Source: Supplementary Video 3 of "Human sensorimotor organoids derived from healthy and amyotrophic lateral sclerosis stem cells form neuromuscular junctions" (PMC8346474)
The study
The authors grow adherent organoid cultures from human induced pluripotent stem cells, from healthy people and people with amyotrophic lateral sclerosis. They look for motor neurons, skeletal muscle and the synapses between them, and test whether these synapses work.

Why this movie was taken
It belongs to the test of whether neurons can drive muscle. Neurons express the blue-shifted channelrhodopsin TsChR2 under the neuronal synapsin promoter (hSYN1). Areas containing both neurons and striated muscle were given blue light (405 nm, 300 ms pulses at 0.2 Hz). It is a single greyscale panel, 155 frames, with an overlay that appears to come from TrackMate (Fiji), which was used to follow cell bodies: magenta circles are probably detected spots (20 µm diameter setting), coloured lines their tracks. Full-length tracks are already drawn in the first frame, so lines there are not past movement. The meaning of the line colours, the cell line, culture age, frame interval, scale and light-pulse times are not given in the frames.

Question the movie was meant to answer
Does the tissue move when the neurons are stimulated with light, and if so, how and in what direction?

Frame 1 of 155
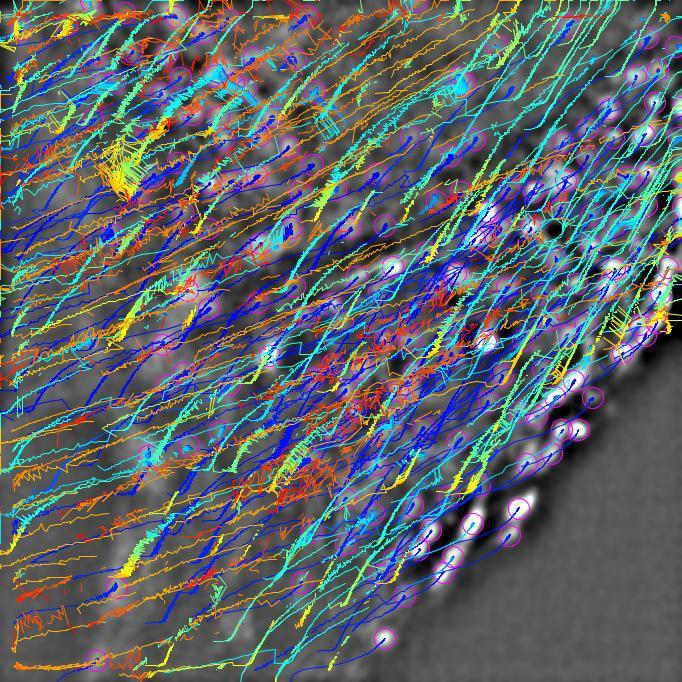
The tissue is a human iPSC-derived sensorimotor culture in which neurons and striated muscle grow together. Motor neurons normally excite muscle by releasing acetylcholine onto its nicotinic receptors; the muscle then depolarises, releases stored calcium and shortens. Here the neurons should carry TsChR2, so each 405 nm pulse should let cations into them and trigger firing, while muscle, lacking the synapsin-driven channel, should contract only if neurons signal to it. Cell bodies attached to contracting fibres would be carried passively, so their displacement reports force spreading through the tissue. A neural drive should appear as brief pulls about every 5 s, whereas crawling cells would move slowly and independently.

At the start, the culture is a dense, continuous tissue with an intact margin, where compact cell bodies line up beside a cell-free area. Nothing in this view distinguishes neurons from muscle, and striations are not resolved. One frame cannot show whether the muscle is relaxed or already under tension. The precomputed tracks, many roughly parallel across the tissue, hint that neighbouring cells will be carried together, but they could equally reflect slow retraction, detachment or drift. The later frames must separate these from repeated, recoiling twitches.

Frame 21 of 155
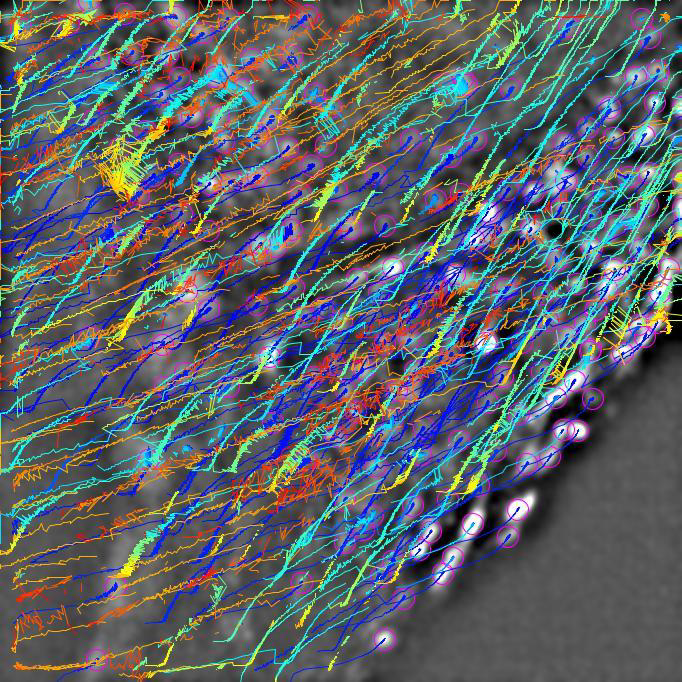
The tissue is mechanically quiet over this stretch. Cell bodies along the free margin and deeper in the sheet keep their places to within about half a micrometre (if the 20 µm setting holds), and a small dark, round structure among the inner cells neither changes nor shifts. The few changes in which spots are detected are no larger than frame-to-frame flicker, so no muscle shortening strong enough to carry its neighbours is visible.

This weakens one explanation left open earlier. Steady drift or slow retraction, at a rate that would produce the long tracks, should already have moved the cells noticeably by now, so most of that displacement probably comes later and faster.

The stillness does not show that neurons and muscle are uncoupled. Light may not yet have been delivered, or firing may not yet have recruited enough fibres; twitches of about a micrometre or less could also be missed. For now, this serves as a resting reference for later movement.

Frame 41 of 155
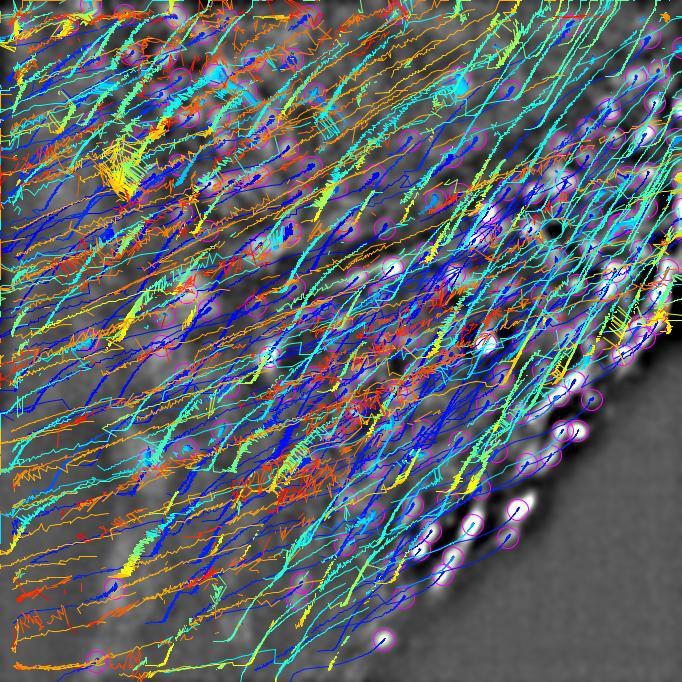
The tissue remains mechanically at rest. The marginal cells, the elongated cell deeper in the sheet and the small dark, round structure among the inner cells all keep their positions, so there is still no sign of muscle shortening strong enough to pull on its neighbours. No pull followed by recoil occurs in any frame of this stretch, unless it is as small as a micrometre or so.

With about a quarter of the movie now past, steady drift or constant-rate retraction becomes harder to defend as the source of the long tracks. Many cells still sit at one end of their track, as expected if most of the displacement lies ahead.

The cells' unchanged spacing fits a tissue whose tension is balanced by its attachments. Whether the neurons are silent, unstimulated or firing without recruiting enough muscle cannot be told, because neither light pulses nor electrical activity is visible here.

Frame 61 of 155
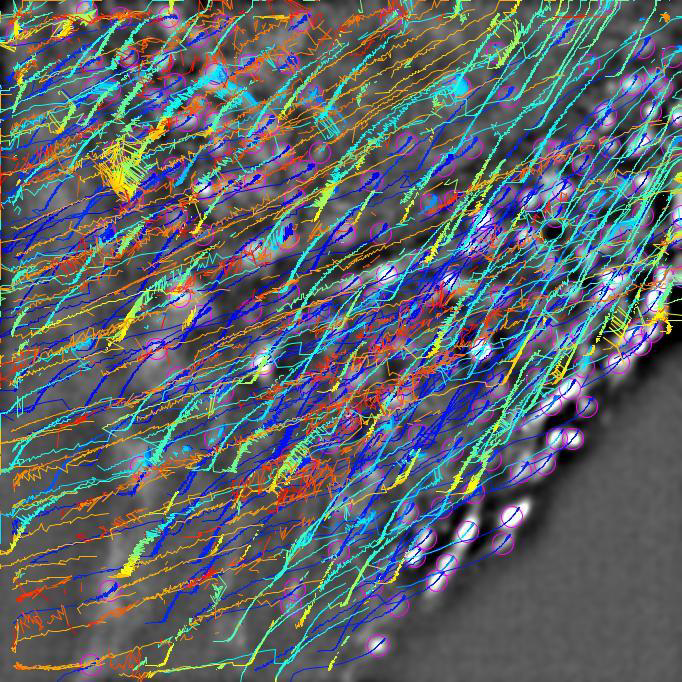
The tissue has now begun to move as a connected sheet. Cells along the free margin start to creep about halfway through the interval and speed up smoothly, so that roughly half of their displacement falls in the last four frames. By the end they have moved about 0.4 of a spot diameter along the margin, and cells deep inside about 0.3, with little change of spacing between neighbours. Cells crawling on their own would not take the same direction together, so they are probably being carried.

A likely cause is muscle shortening that pulls through cell contacts and matrix. Because neighbours move with so little local squeezing, the contracting fibres may lie largely outside this view. The accelerating onset supports the earlier inference that displacement would come late and fast.

A slip of the sheet could look similar. A shift of the dish fits less well, because margin and deep cells do not move equally. No recoil has been seen yet, and the light pulse is not visible, so neuronal drive remains unproven.

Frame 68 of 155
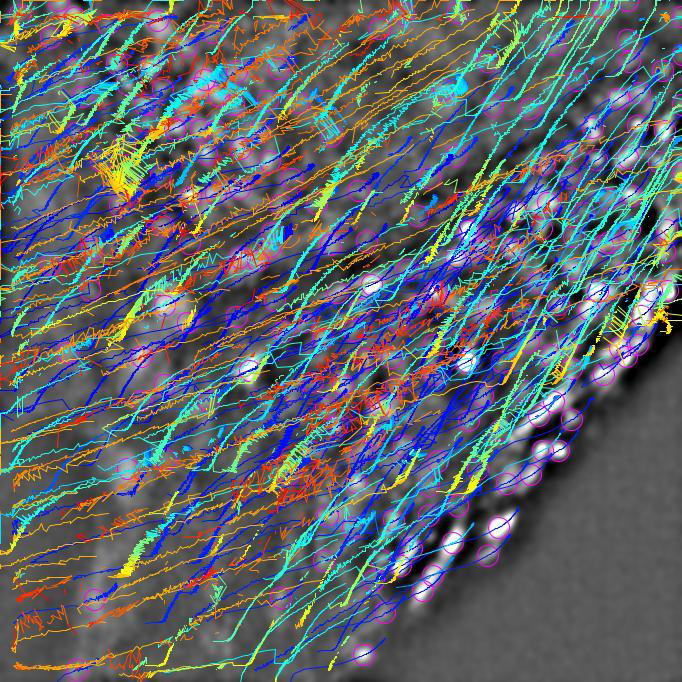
The sheet is being pulled further and faster in the same direction. In only seven frames, cell bodies travel about 0.65 to 0.9 of a spot diameter along the free edge (13–18 µm if the 20 µm setting holds), whereas the previous twenty frames brought less than half of one. The displacement builds over successive frames with no recoil, so the earlier creep was the start of a sustained movement, not a complete twitch.

Neighbours largely keep their spacing, as expected if cells and matrix transmit force through a coherent tissue. Muscle shortening, probably mostly outside this view, could produce this: fibres that keep cycling their cross-bridges while calcium stays high would pull progressively before relaxing.

Release of the sheet from its substrate could look similar. A stage shift is less likely, since marginal cells travel further than deep ones, and the small dark, round structure among the inner cells stays in place as they pass it. A return towards the resting position would favour contraction; neuronal drive still needs timing against the light pulses.

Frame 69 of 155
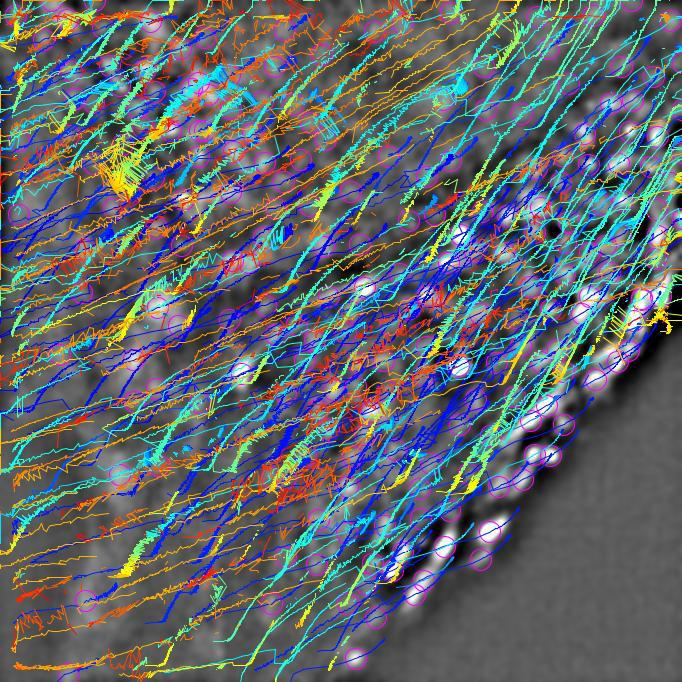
The pull on the sheet has intensified. In a single frame, cell bodies at the margin and deep inside move together by about 0.3–0.45 of a spot diameter (roughly 6–9 µm if the 20 µm setting holds), about twice the marginal step just before. They continue mainly along the free edge, but the marginal cells also draw slightly back from the cell-free area, so the force now has an inward component.

Spacing between neighbours hardly changes, so this patch is probably still being carried rather than shortening itself. A contraction recruiting more fibres, or continued cross-bridge cycling while calcium is high, could keep the speed rising like this, with the pulling muscle lying outside this view. Progressive loss of adhesion in a sheet already under tension would look alike. A stage jolt is unlikely, because the small dark, round structure among the inner cells has not moved with them.

No recoil has appeared, and without light-pulse times the speeding-up cannot be assigned to neuronal firing.

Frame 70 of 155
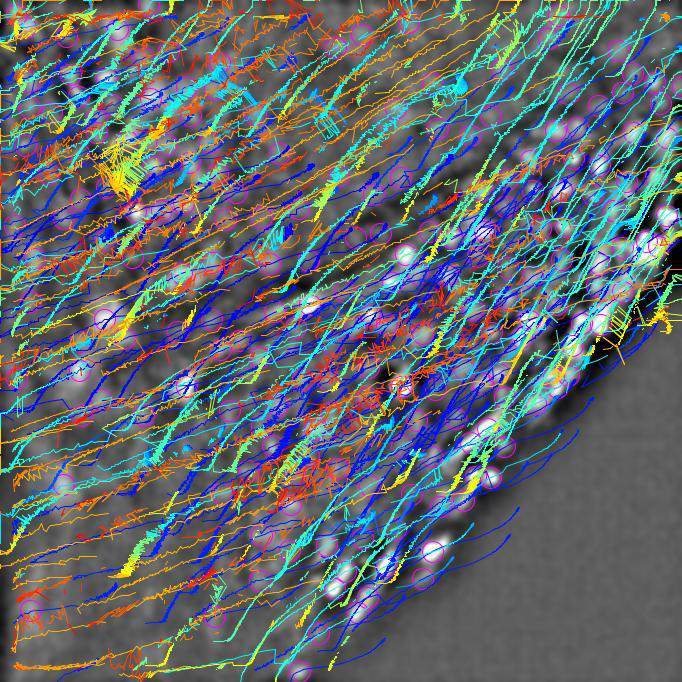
The tissue is now being hauled at its highest rate so far. In one frame, cell bodies at the margin and deep inside jump together by about 2.4 to 3 spot diameters (49–64 µm, mostly near 58, if the 20 µm setting holds), roughly seven times the previous step. The margin retreats inward as well as along its length, so the inward component seen earlier has grown.

Cells nearer the free edge and at the trailing side jump further than those deep inside or ahead, and on a slightly different heading. The patch therefore shears and shortens by between one and two per cent along its path while it is carried, which a simple stage shift cannot do. A pull from ahead alone should stretch a dragged sheet. Fibres shortening within the patch would fit better, as would a pre-tensioned sheet whose attachment behind has given way; both may act together.

The frame interval is unknown, so a gap in recording could exaggerate the speed. With no recoil or pulse times, neuronal drive stays unproven.

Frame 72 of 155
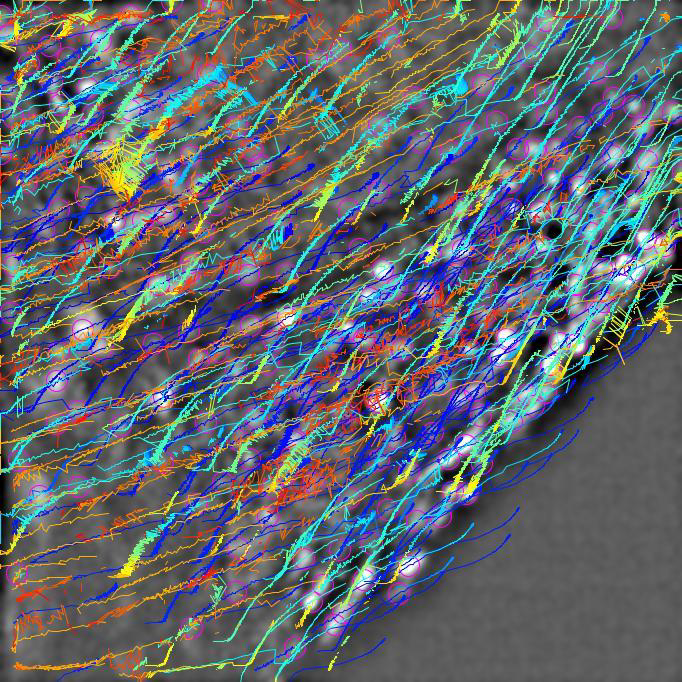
The pull on the sheet has passed its fastest phase but not yet let go. Cell bodies continue in the same direction by about 0.7 of a spot diameter, then about 0.55 (roughly 14 and 11 µm per frame if the 20 µm setting holds), against nearly three in the step before. A shortening muscle would slow like this as its force comes into balance with stretched tissue and remaining attachments; a sheet freed from an adhesion would also slow as it settles.

Cells at the trailing end of the margin move somewhat further, mostly along the edge, while deeper cells and those further ahead take a more inward course. The patch is thus still shortening slightly along its path as it travels, which again argues against a pure stage shift.

The isolated fast step could be peak contraction, sudden release or missing frames. Because motion is still forward, recoil remains the key test, and neuronal drive stays unproven.

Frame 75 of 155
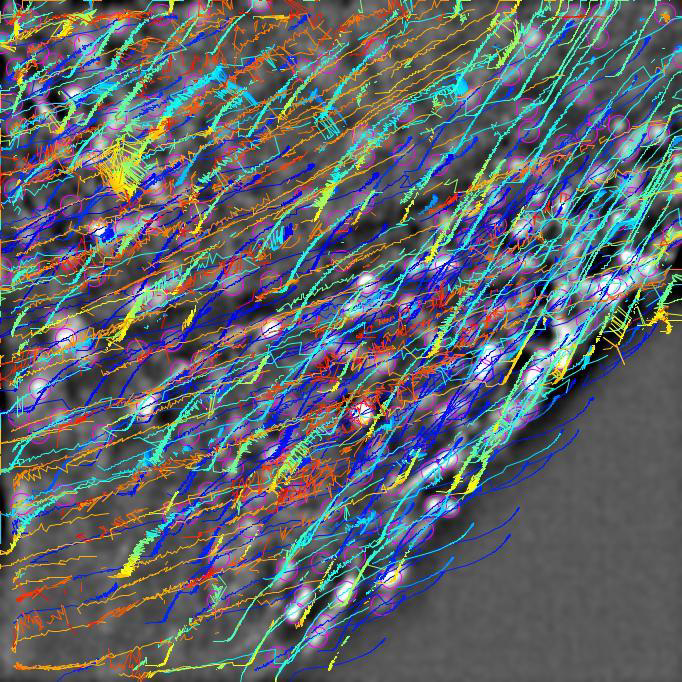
The tissue is still being pulled the same way, but the pull is losing pace. Cell bodies move about 0.8 to 1.15 spot diameters in three frames, roughly 5–8 µm per frame if the 20 µm setting holds, against 11–14 µm just before. No recoil has begun, so any contracting muscle is probably still shortening, or holding its force against its load; a freed sheet settling would also slow gradually.

The patch is now visibly strained as well as carried. Marginal and trailing cells travel about a third further than deep ones, so the patch goes on shortening along its path, while a gap just behind the margin enlarges as one cluster draws away from the cells following it. Trailing marginal cells still move mainly along the edge, while deeper cells take a more inward course. Such uneven strain shows that force is not shared equally through cell contacts and matrix, and a stage shift alone cannot produce it. Whether neurons triggered the pull remains unresolved, as neither recoil nor pulse timing is available.

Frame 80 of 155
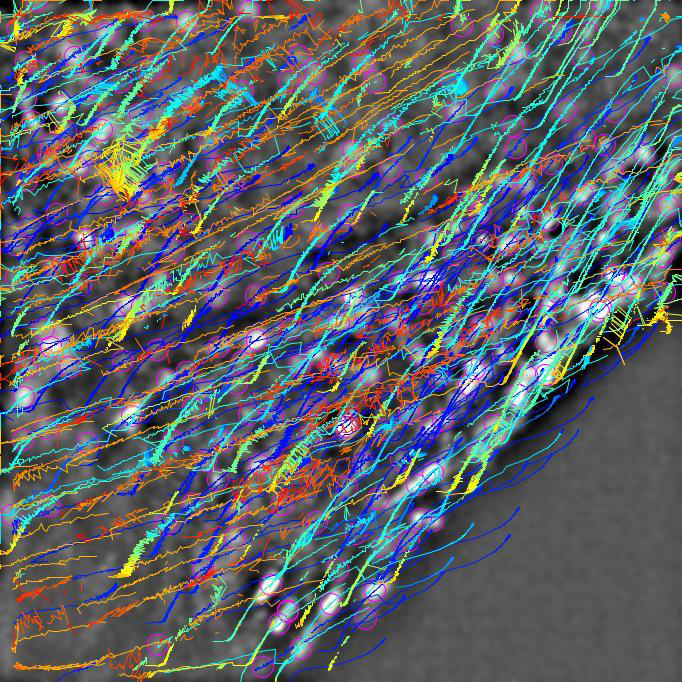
The tissue is still being carried the same way, but the movement is dying down. Cell bodies advance about 0.75 to 1.1 spot diameters in five frames, or roughly 3–4.5 µm per frame if the 20 µm setting holds, against 5–8 µm just before. The advance comes in small, forward steps, with no pause or recoil.

Slowing from a single large jump into a long, shrinking tail is what a viscoelastic sheet does as stretched matrix and cell contacts take up the load. Muscle holding its force after its fastest shortening could produce this, but so could a partly detached sheet creeping to a new balance. In this study's separate movie of muscle contraction, a short pull recoils within about twenty frames, but a longer one keeps the tissue displaced for scores of frames before it relaxes. The frame interval is unknown here, so missing recoil does not yet separate release from sustained contraction.

Trailing marginal cells still travel mostly along the edge and a little further than many cells ahead, while deeper cells head more inward. The strain therefore persists, and the gap behind the margin does not clearly widen. Neuronal drive remains untested.

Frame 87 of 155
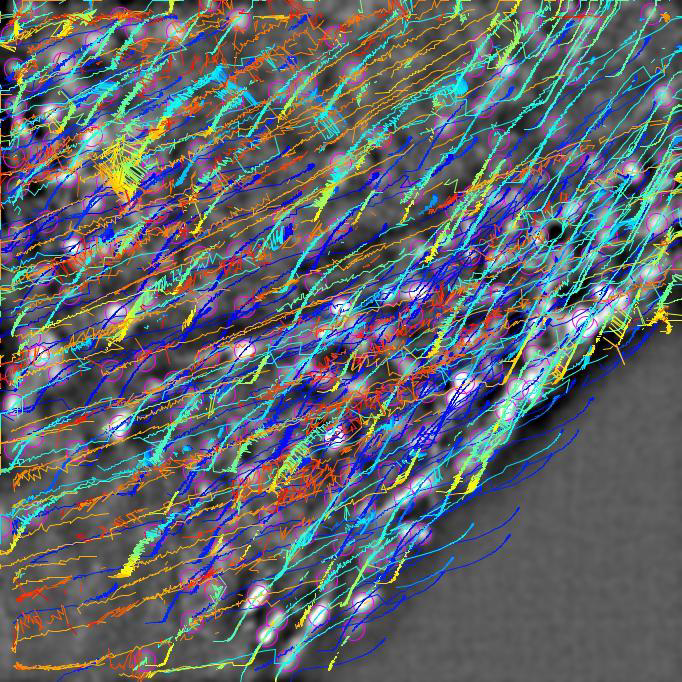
The tissue is now creeping rather than being hauled. Cell bodies advance only about 0.65–0.95 spot diameter in seven frames (roughly 2–3 µm per frame if the 20 µm setting holds, somewhat over half the previous rate), in small forward steps without recoil. This continuing decay fits contacts and matrix still relaxing after a fast load change.

Cells at the trailing end still travel further than most of those ahead, so the patch goes on shortening along its direction of travel, by a little under one per cent over this stretch. Fibres shortening within the patch could compress it, as could a pre-tensioned sheet that has let go behind and is gathering up against tissue still anchored ahead.

The long one-way creep suits release, perhaps triggered by contraction, but a sustained contraction would also hold or slowly gain ground. Over this stretch the tissue shows no repeated twitching; whether any light pulse fell within it is unknown.

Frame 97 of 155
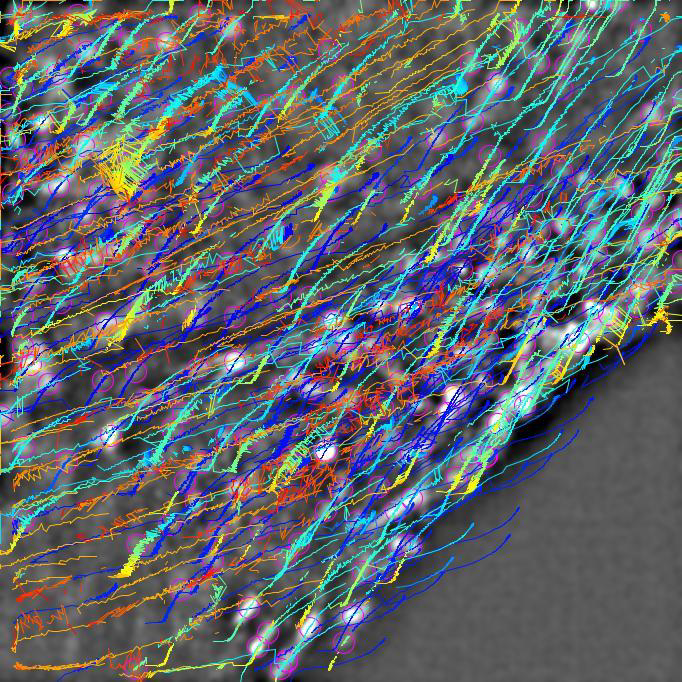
The tissue is still creeping the same way and its decay continues. Cell bodies advance about 0.55–0.9 spot diameter in ten frames (roughly 1–2 µm per frame if the 20 µm setting holds), somewhat slower than before, in small steps with neither recoil nor a fresh surge. Contacts and matrix are probably still redistributing load while the sheet approaches a new balance.

Shortening along the direction of travel persists, with cells at the trailing end again moving furthest. The dark, round structure among the inner trailing cells holds its place while its neighbours slide past, until one comes to lie over it and hides it late in the interval. It is therefore not a gap closing within the tissue. A mark in the optics should not be hidden so fully by cells, so it is probably an object in or beneath the culture that the sheet slides across.

The crowding suits both a released sheet gathering itself up and fibres held shortened within it. Relaxation of a contracted muscle should stretch the patch back, and that has not begun. No rhythmic pulling is visible, so neuronal drive remains unsupported here.

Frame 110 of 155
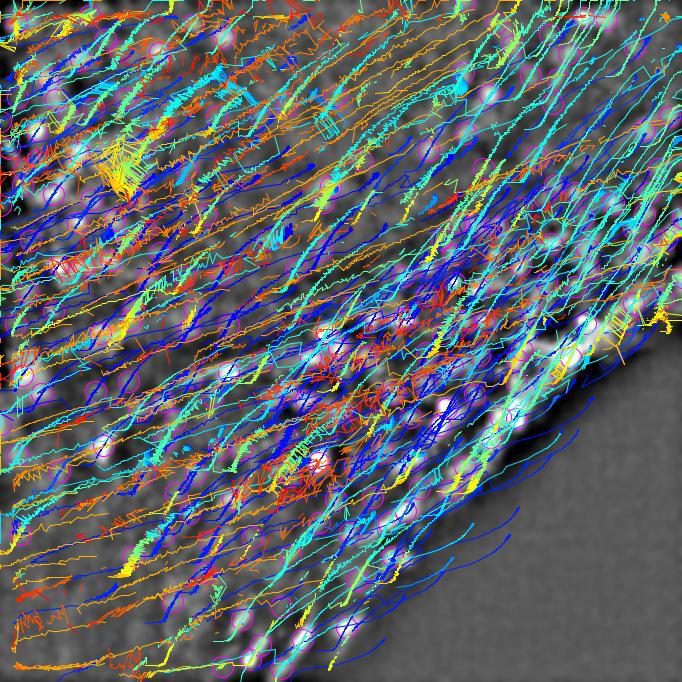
The tissue keeps creeping in the same general direction, and its decay continues. Cell bodies advance about 0.5–0.8 spot diameter in thirteen frames, near 1 µm per frame if the 20 µm setting holds, in small steps without recoil or a fresh surge. This is probably contacts and matrix still relaxing under a residual load.

The strain is evening out. Cells at the trailing end outrun those ahead by less than before, and the patch now shortens along its path at well under its earlier rate. Marginal cells slide along the edge and slightly toward the cell-free area, so the inward part of the pull has faded.

The dark, round structure near the trailing end stays hidden for most of the interval and starts to reappear at its close, as the cells lying over it move on. This supports real sliding of the sheet over something that does not move with it.

Release followed by settling would explain this creep; sustained contraction is also possible. There are still no repeated pulls to support pulsed neuronal drive.

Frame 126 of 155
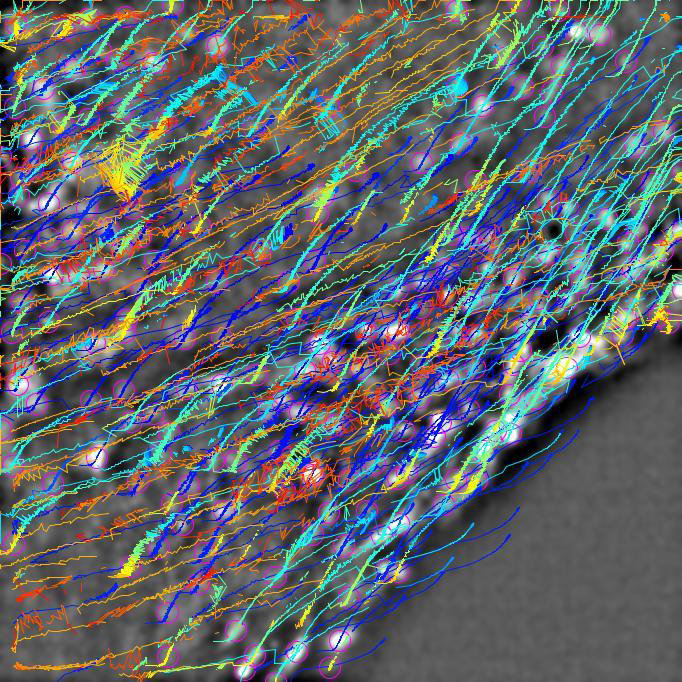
The tissue is still settling in the same direction, only slightly slower than before. Cell bodies advance about 0.5–0.75 spot diameter in sixteen frames (roughly 0.8 µm per frame if the 20 µm setting holds), again without pause, recoil or a new surge. Contacts and matrix are probably still relaxing under a small residual load. Shortening along the path has nearly stopped, but cells at the margin go about a third further than those deep inside, and the gap just behind the margin appears to enlarge as a marginal cluster moves away from it, so the load is still shared unevenly.

The dark, round structure among the inner trailing cells grows more distinct as the cells over it leave, while its neighbours slide past. It holds the same place throughout. If it sits on the dish, as its covering and uncovering by cells suggests, the tissue really is slipping over its substrate.

Release with slow settling and a contraction slowly losing to its load both remain open, and no pulsed neuronal drive is evident.

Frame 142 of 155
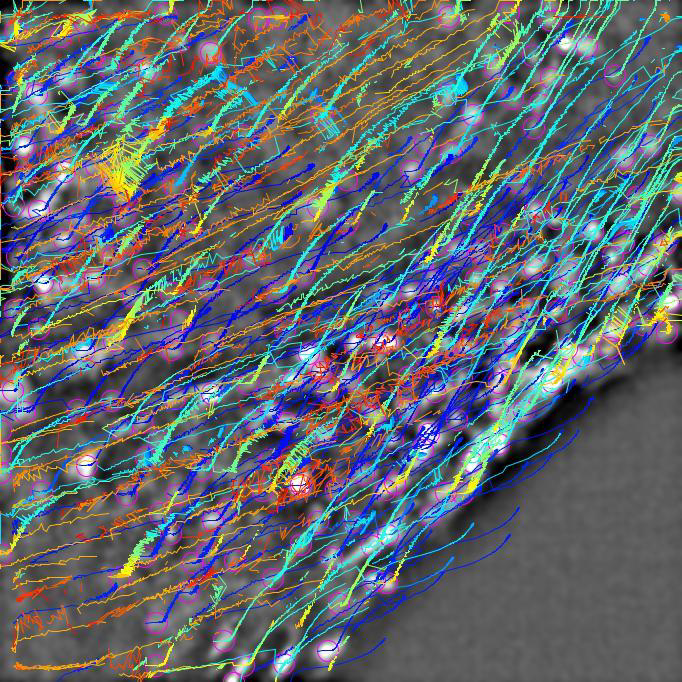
The tissue slides along its free edge at a nearly constant creep for most of this stretch, then begins to speed up at its very end. Cell bodies advance about 0.8 µm per frame until two frames from the close, and then about 2 and 4 µm in successive frames (if the 20 µm setting holds), turning inward as they do. The creep no longer slows, so a small pull probably persists. It could come from residual tension in the matrix, non-muscle actomyosin contractility or weakly active fibres. The late acceleration and change of heading mean that a new pull has started, or that another attachment is beginning to yield.

Over the whole interval, cells at the margin travel about a third further than deep ones. The sheet therefore continues to shear, perhaps because deeper tissue is better anchored.

The dark, round structure stays fixed until late in the interval, when it becomes partly masked as neighbouring cells arrive. This favours an object beneath the tissue over a mark in the optics, and so real slip over the dish.

With no recoil yet, and only the beginning of another pull, pulsed neuronal drive remains unsupported.

